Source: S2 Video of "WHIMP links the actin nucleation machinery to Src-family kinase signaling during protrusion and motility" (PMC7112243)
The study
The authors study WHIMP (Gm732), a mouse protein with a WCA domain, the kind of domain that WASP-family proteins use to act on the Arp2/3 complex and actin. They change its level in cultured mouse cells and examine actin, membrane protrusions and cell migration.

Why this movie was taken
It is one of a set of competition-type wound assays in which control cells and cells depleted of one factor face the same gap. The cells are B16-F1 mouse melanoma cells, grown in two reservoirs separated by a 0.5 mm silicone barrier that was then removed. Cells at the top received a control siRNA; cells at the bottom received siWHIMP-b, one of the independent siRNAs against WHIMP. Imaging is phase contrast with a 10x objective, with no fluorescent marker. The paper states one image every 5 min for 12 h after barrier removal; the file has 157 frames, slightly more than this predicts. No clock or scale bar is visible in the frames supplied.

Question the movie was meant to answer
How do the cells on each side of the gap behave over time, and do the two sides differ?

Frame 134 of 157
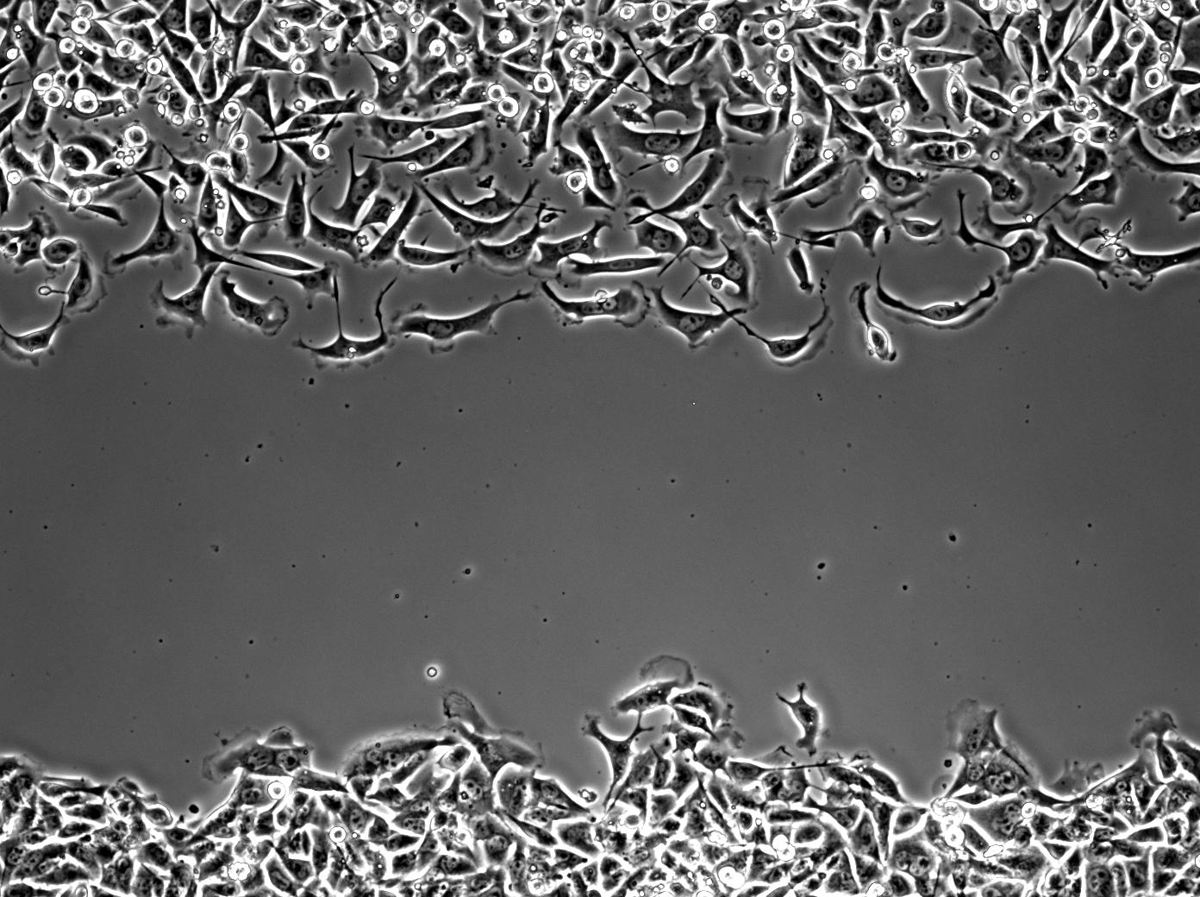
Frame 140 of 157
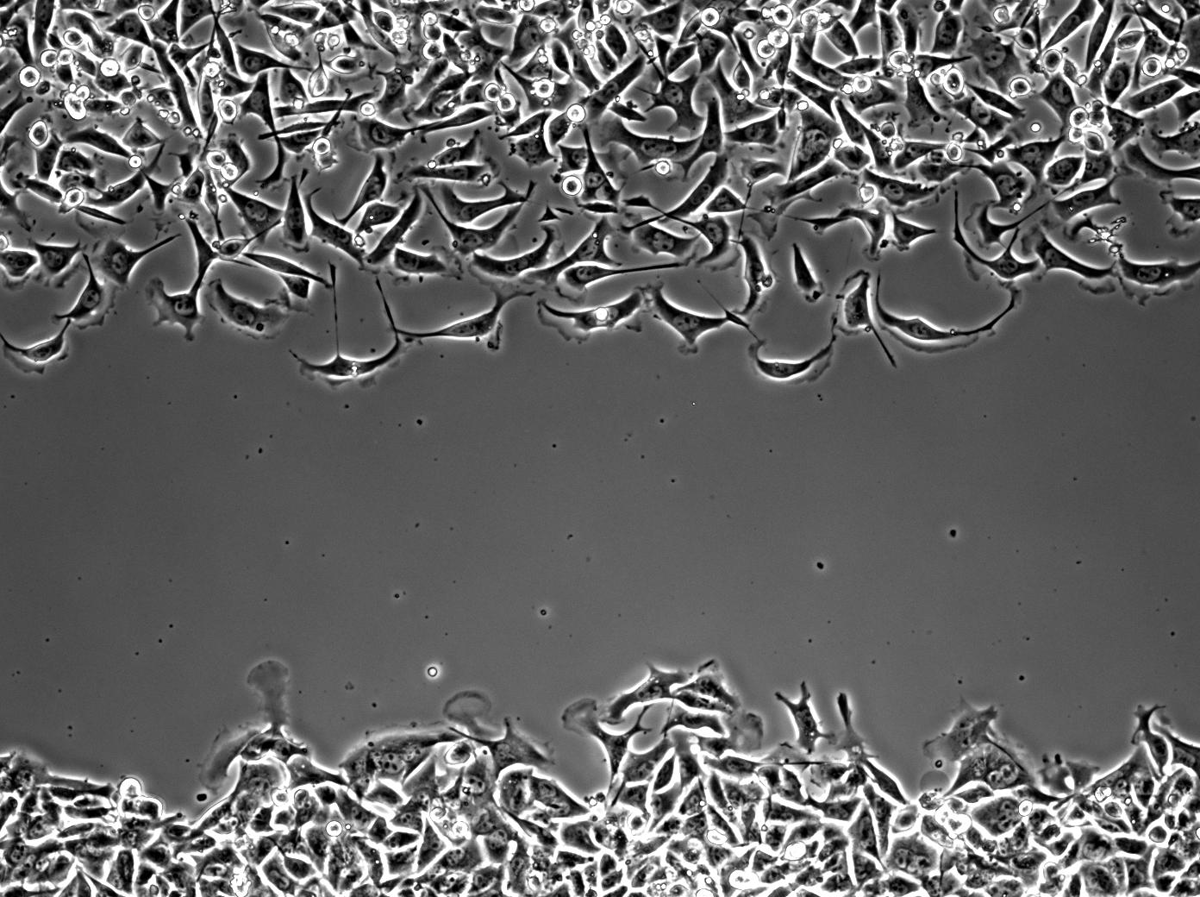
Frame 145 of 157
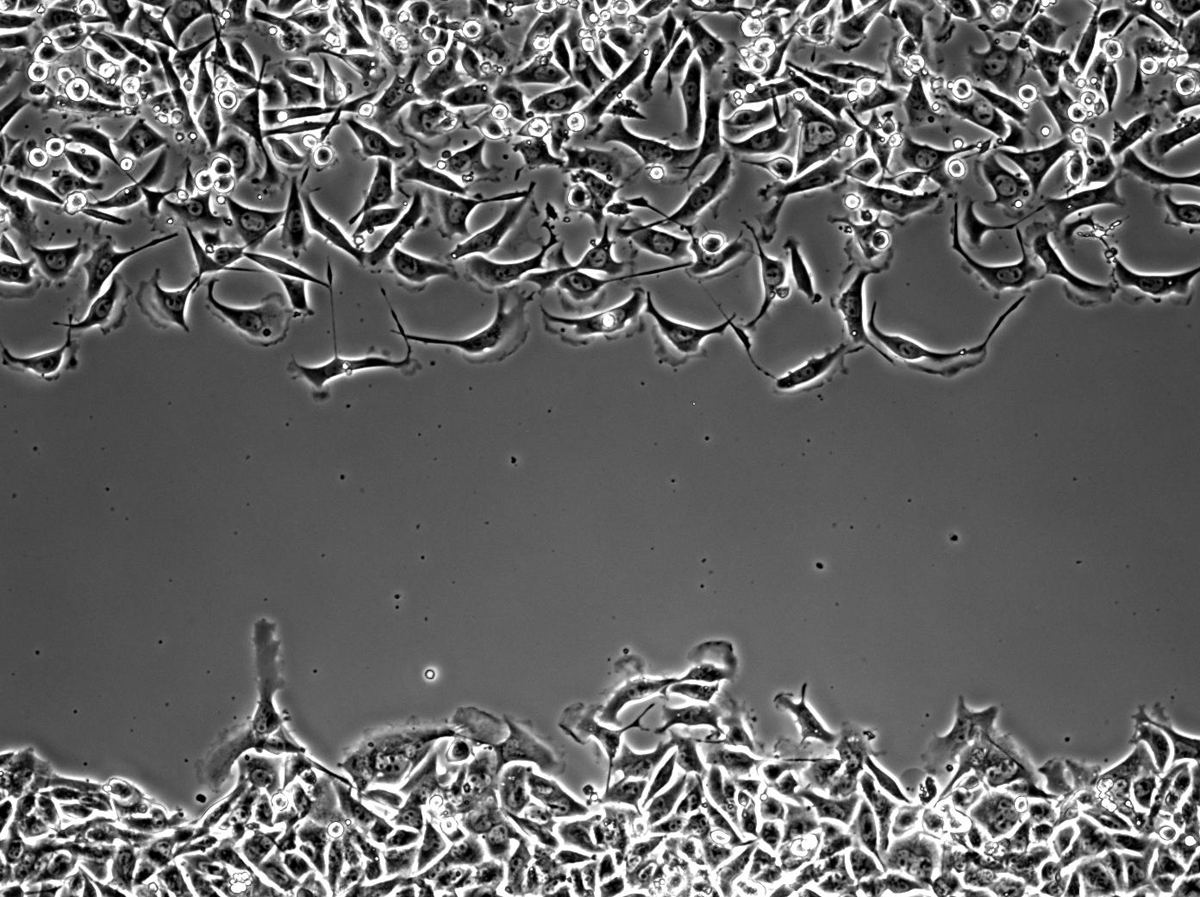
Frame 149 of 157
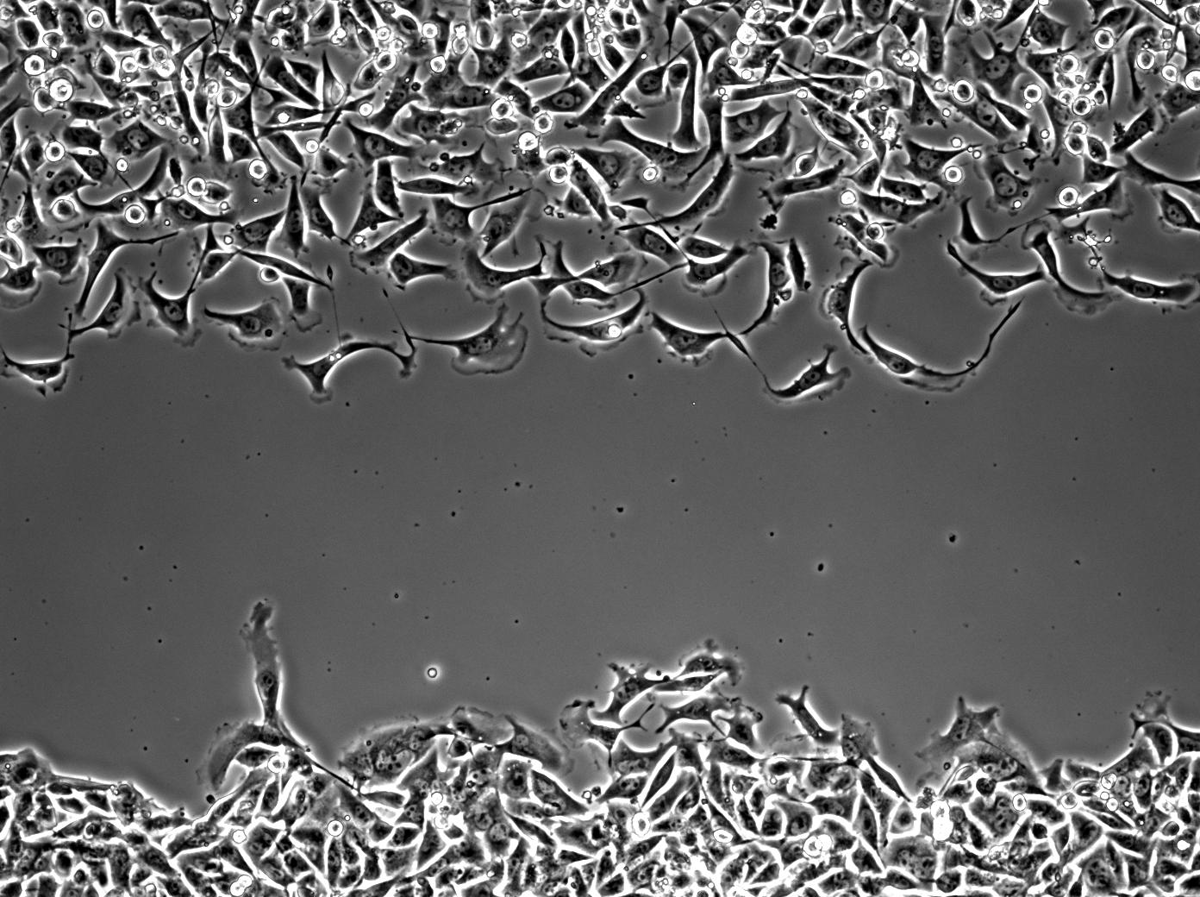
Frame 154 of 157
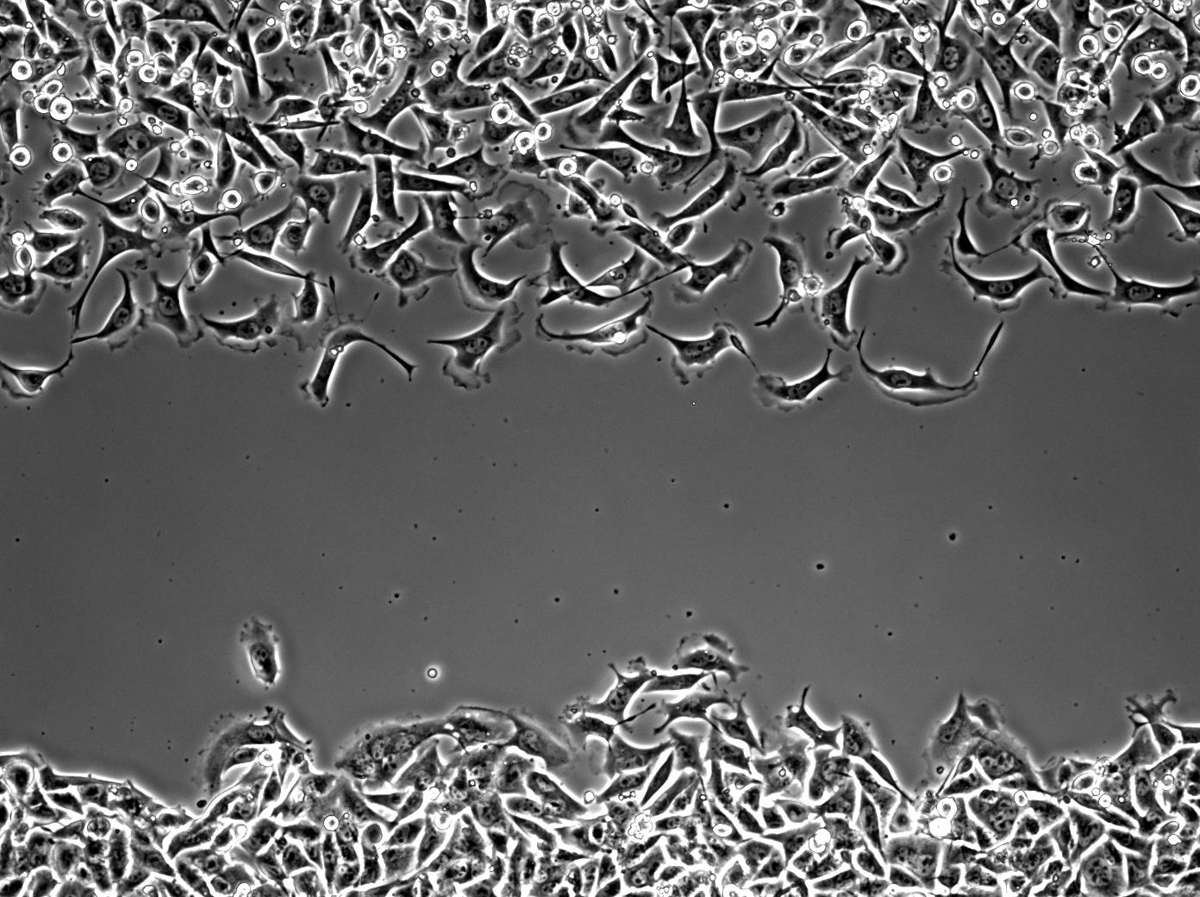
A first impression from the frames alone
A depleted cell migrates end-on by a long, pale strap, a different mode from the broadside control crescents. Seen: a very thin lamella extends far into the gap on a narrow neck (frames 139-145) while the cell body stays in the sheet. The body then slides up the strap, the tail thins and disappears, and the cell ends as a compact oval (154-157). Most control leaders instead move as wide crescents with the nucleus close behind a broad front. Inference: if this recurs, WHIMP loss may change how protrusion and body transport are timed and oriented (protrude first, translocate later) instead of simply weakening protrusion. It is one clear cell, so it may be an unusual individual.

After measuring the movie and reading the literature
One depleted cell reaches first, moves body later
At the edge of a WHIMP-depleted melanoma sheet, one cell pushed out a long thin strap while its nucleus lagged, then moved its body along it and broke free; this full sequence was seen in one cell only, and no effect of WHIMP loss is shown.

The tests that would tie this behaviour to WHIMP are missing: no control-versus-control dish, no rescue, no per-cell measure of depletion, and no complete tip-to-nucleus survey of margin cells. What stands is one cell: 1 full sequence, at 1 of 6 margins in 3 movies.

That event is real. On a bulge of the siWHIMP-b margin a cell starts a small lamella at about frame 135. It becomes a fan on a neck, then a pale strap pointing into the gap. The tip advances at roughly 1.8-2 um/min (scale inferred from the 0.5 mm gap). Tip-to-nucleus distance rises from about 22 to about 68 um by frame 144, then falls to 25 um once the cell is free (hand-read). The body is already entering the strap by frames 142-144, so the phases overlap. Near the end the front drops back while a rear tether remains, and the tether is gone one frame later. The oval is therefore partly a collapse of the front. Repeated frames and drift are excluded.

Extending first and bringing the body later is the ordinary crawling cycle, here stretched. A second end-on escape from the same margin had about 38 um of lag, and a siWHIMP-a cell 31-43 um. A siBrk1 cell became columnar. Control cells were not all broadside: one detached with a trailing tail, and two held long narrow processes, although I saw no control body travel along one.

The counts do not favour the depleted side. In this movie narrow projections were more frequent on the control margin, 83 detections against 28, with lengths up to 98 px against the strap's 108. Long pale lamellae were 0 of 210 control and 8 of 264 depleted detections, but 5 of the 8 are this cell, and the other movies, where the detector is uncalibrated, showed no clear side difference. The tip also outpaces the paper's control average of about 1.1 um/min, which could mean an incompletely depleted escapee.

The paper reports narrower, slower protrusions and, in the text read, no strap or nuclear lag. Fig 8B seems to show this cell as a free oval, in a mirrored panel. The nearest paper opened describes WAVE-complex-null fibroblasts that extend one long pseudopod and then pull the rear forward (PMC7407199). What is left is one melanoma cell doing something similar. A WHIMP-specific migration mode is not supported; I put it at about 8%.

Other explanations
1. WHIMP loss changes protrusion shape and delays body transport: about 8%. For: depleted side; the paper reports narrower protrusions; WAVE-complex loss gives thin-pseudopod migration with the body pulled behind (PMC7407199). Against: 1 cell, 1 siRNA; the measured siWHIMP-a example has a much smaller lag; the siWHIMP-b edge cells inspected were mostly broad and short; narrow projections also occur on control margins; no rescue.
2. An incompletely depleted escapee: about 10%. For: 20-30% of the protein remains in the blots (Fig 8A) and the tip is fast. Against: no per-cell measure, and a well-protruding cell would be expected to be wide.
3. Density or margin geometry instead of siRNA: part of the best explanation. The bottom sheet looks denser and less scattered than the control sheet (supplied frames; density not measured), and the cell sits on a bulge. Cannot be separated here.
4. Artefact, drift or a floating cell: under 1%.
5. Retraction fibre instead of protrusion: under 2%; the tip advances over empty substrate for about 14 frames with a fan-shaped front.

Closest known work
Nearest, opened: PMC7407199, in passages. Nckap1-knockout mouse fibroblasts, lacking the WAVE complex, polarise and move with a long thin pseudopod that adheres at its tip, after which the rear is pulled forward; pseudopod length from nucleus edge to tip is measured. Same: one long protrusion first, body later, on a 2D substrate, with an Arp2/3 activator lost. Differs: full knockout, fibroblasts, many cells, collagen or fibronectin. What is left as new here is only one B16-F1 cell, in a WHIMP-knockdown margin, with a flat pale strap and fan-like front.
PMC7112243 (source, opened): narrower, slower protrusions after depletion; no strap mode in the text read.
PMC5364437 (not opened; abstract): FMNL2/3 loss in B16-F1 reduces lamellipodial width. PMC9511706 (not opened; abstract): lamellipodia-like structures in B16-F1 lacking the WAVE complex.
A search naming WHIMP returned the source as the only paper about this protein.

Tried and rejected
Finger detector: first version gave no output. The reworked version (every second frame) found the strap (108 px, 10 sampled frames) but went against a depleted-side excess in this movie: 83 detections and 10 tracks on the control margin, 28 detections and 3 tracks on the depleted margin. Other margins (detections): siWHIMP-a movie, control 110, depleted 283; siBrk1 movie, control 48, depleted 77. Many come from image edges, curved cells or gaps in the sheet, so these are not rates.
Pale-lamella detector (every third frame): strap is the top hit in the main movie (77 px). In the other two movies it showed no clear side difference: above 48 px, siWHIMP-a movie control 39 of 497, depleted 44 of 508; siBrk1 movie control 66 of 605, depleted 69 of 464. It is not calibrated there; a check viewed two reported hit positions and found debris or no strap. In the main movie 3 of the 8 hits are not this cell; those at x about 950-1000 are in the region of a broad triangular cell, and the hit at x 484, frame 77, was not inspected.
Nuclear positions are hand readings; automatic nucleus tracking was not attempted, and control nuclear lags were not measured.

